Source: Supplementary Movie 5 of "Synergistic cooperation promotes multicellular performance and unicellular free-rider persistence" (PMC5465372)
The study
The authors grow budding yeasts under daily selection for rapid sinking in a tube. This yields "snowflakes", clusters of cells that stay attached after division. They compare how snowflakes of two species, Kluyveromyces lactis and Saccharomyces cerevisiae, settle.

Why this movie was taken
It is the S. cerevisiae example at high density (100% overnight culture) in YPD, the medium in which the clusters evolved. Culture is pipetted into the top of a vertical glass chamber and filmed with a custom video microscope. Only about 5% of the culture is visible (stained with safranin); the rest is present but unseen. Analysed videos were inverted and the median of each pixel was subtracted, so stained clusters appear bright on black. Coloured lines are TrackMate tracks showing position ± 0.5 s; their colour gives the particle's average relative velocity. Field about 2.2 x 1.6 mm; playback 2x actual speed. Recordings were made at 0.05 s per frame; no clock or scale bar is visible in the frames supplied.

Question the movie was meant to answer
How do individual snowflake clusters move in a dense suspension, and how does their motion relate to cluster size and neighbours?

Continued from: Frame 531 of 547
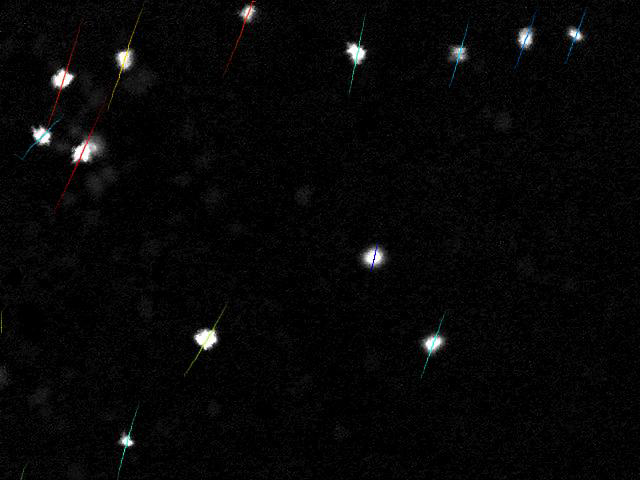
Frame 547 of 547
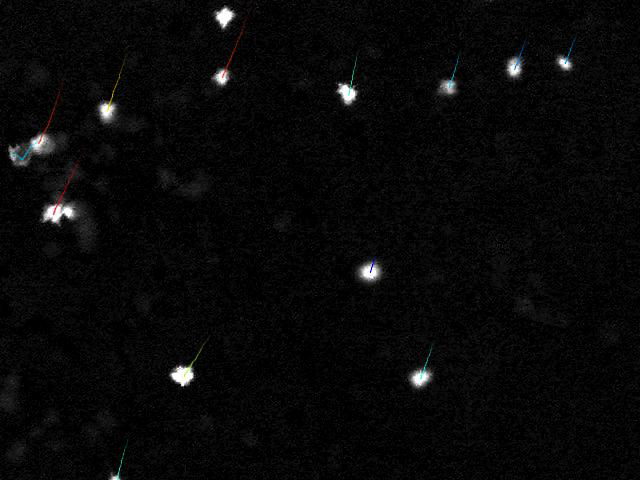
The snowflakes end the movie still sinking at individual speeds, even at close range. One fast cluster, at about 0.22 mm/s, closes from roughly 210 to 80 µm on the oblique slow one, which stays near 0.07. If their depths match, dragged medium should have hurried the slow one, so different depths remain plausible. The slow cluster fades to a ring and the fast one dims on one side, more likely an imaging effect than cell loss, since this slow cluster has already faded and recovered whole.

Beside another fast cluster, the blurred follower sharpens and draws level, about 55 µm away, both at roughly 0.20 mm/s. This companion probably moved into focus, and shared drag could help both, but a turning branch of one body is possible; neither detachment nor capture is shown.

The regional gradient persists, from 0.17–0.22 mm/s in the crowded area to 0.095–0.11 farthest across, although similar-sized clusters still differ. The broad cluster, with no near visible neighbour, has slowed to about 0.05, roughly half its entry speed. Overall, size biases sinking only weakly, while regional flow, depth and probably cell packing limit how well it predicts speed.

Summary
Multicellular yeast clusters sink because their cells are denser than YPD. Viscous drag almost immediately balances each cluster's excess weight, while mother–daughter attachments hold its branches together. The file is missing about 95 single time points, when every cluster jumps double its usual step at once; all speeds here count them, at 0.05 s per step. From 0 to 4 s (frames 1–77), a few isolated-looking clusters settle steadily at about 0.09–0.15 mm/s, with slight sideways drift. From about 8 s (frame 147), more clusters enter. From 12 to 20 s (frames 217–357), clusters overtake neighbours without capture. Around 26–27 s (frames 443–469), neighbours share sideways drift while sinking at different rates, probably because a current carries both. By 31–32 s (frames 531–547), speeds span about 0.05–0.22 mm/s, with most fast clusters on the more crowded side. I saw no clear breakage, and growth is too slow to matter here; clusters that dimmed and stayed in view regained their outlines. Absolute speeds are uncertain by up to about twofold, because track lengths imply faster motion than step timing; relative speeds are safer.

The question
The movie answers partly. Individual clusters follow nearly straight, slanted paths at distinct speeds that change only gradually. Size biases sinking locally: larger clusters outpace smaller ones in frames 217 and 427–469. Over 27 sharp clusters, however, projected diameter predicts speed poorly (rank correlation about 0.26, not distinguishable from none), and position across the field does better (about −0.48). Visible neighbours have little measurable effect during passes, although some passes should change speed little and unequal depths could hide one. Within 150 µm, visible neighbours here differ in sinking speed by about 35% (only seven pair measurements) yet share sideways drift to about 4%. In the matching dense K. lactis movie in YPD (Supplementary Movie 4), such neighbours differ by only about 7% and travel as groups. S. cerevisiae snowflakes therefore appear to settle as individuals carried by regional flow. About 95% of the culture is unseen, so influence from hidden neighbours can be inferred but not measured.

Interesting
1. Most clusters slow as they fall. Of 19 clusters followed long enough, 14 lose 7–32% between the first and last third of their tracks, and the broad one roughly halves its speed (frames 340–547) with no near visible neighbour; four others speed up slightly, so timing alone is not the cause. Growing return flow, a denser suspension below or drift toward a wall could do this. Confidence is high for the slowing and low for the cause. Tracer beads and a diluted culture would test it.

2. Clusters of similar outline differ nearly twofold in speed (frame 531). Cell packing or cell density may vary between clusters, giving selection a route to faster sinking besides size; in other snowflake work, packing changes volume at a fixed cell number [PMC8860445]. Confidence is high for the difference and low for packing, since depth and flow also vary. Settling single clusters in still medium, then measuring their cell volume and trapped medium by 3D imaging, would test it.

3. Two bodies about 55 µm apart sink together at the end (frame 547). They could be entangled clusters, hydrodynamic companions or one turning snowflake. Confidence in any of these is low. Mixing two differently labelled cultures and imaging from two angles would distinguish them.

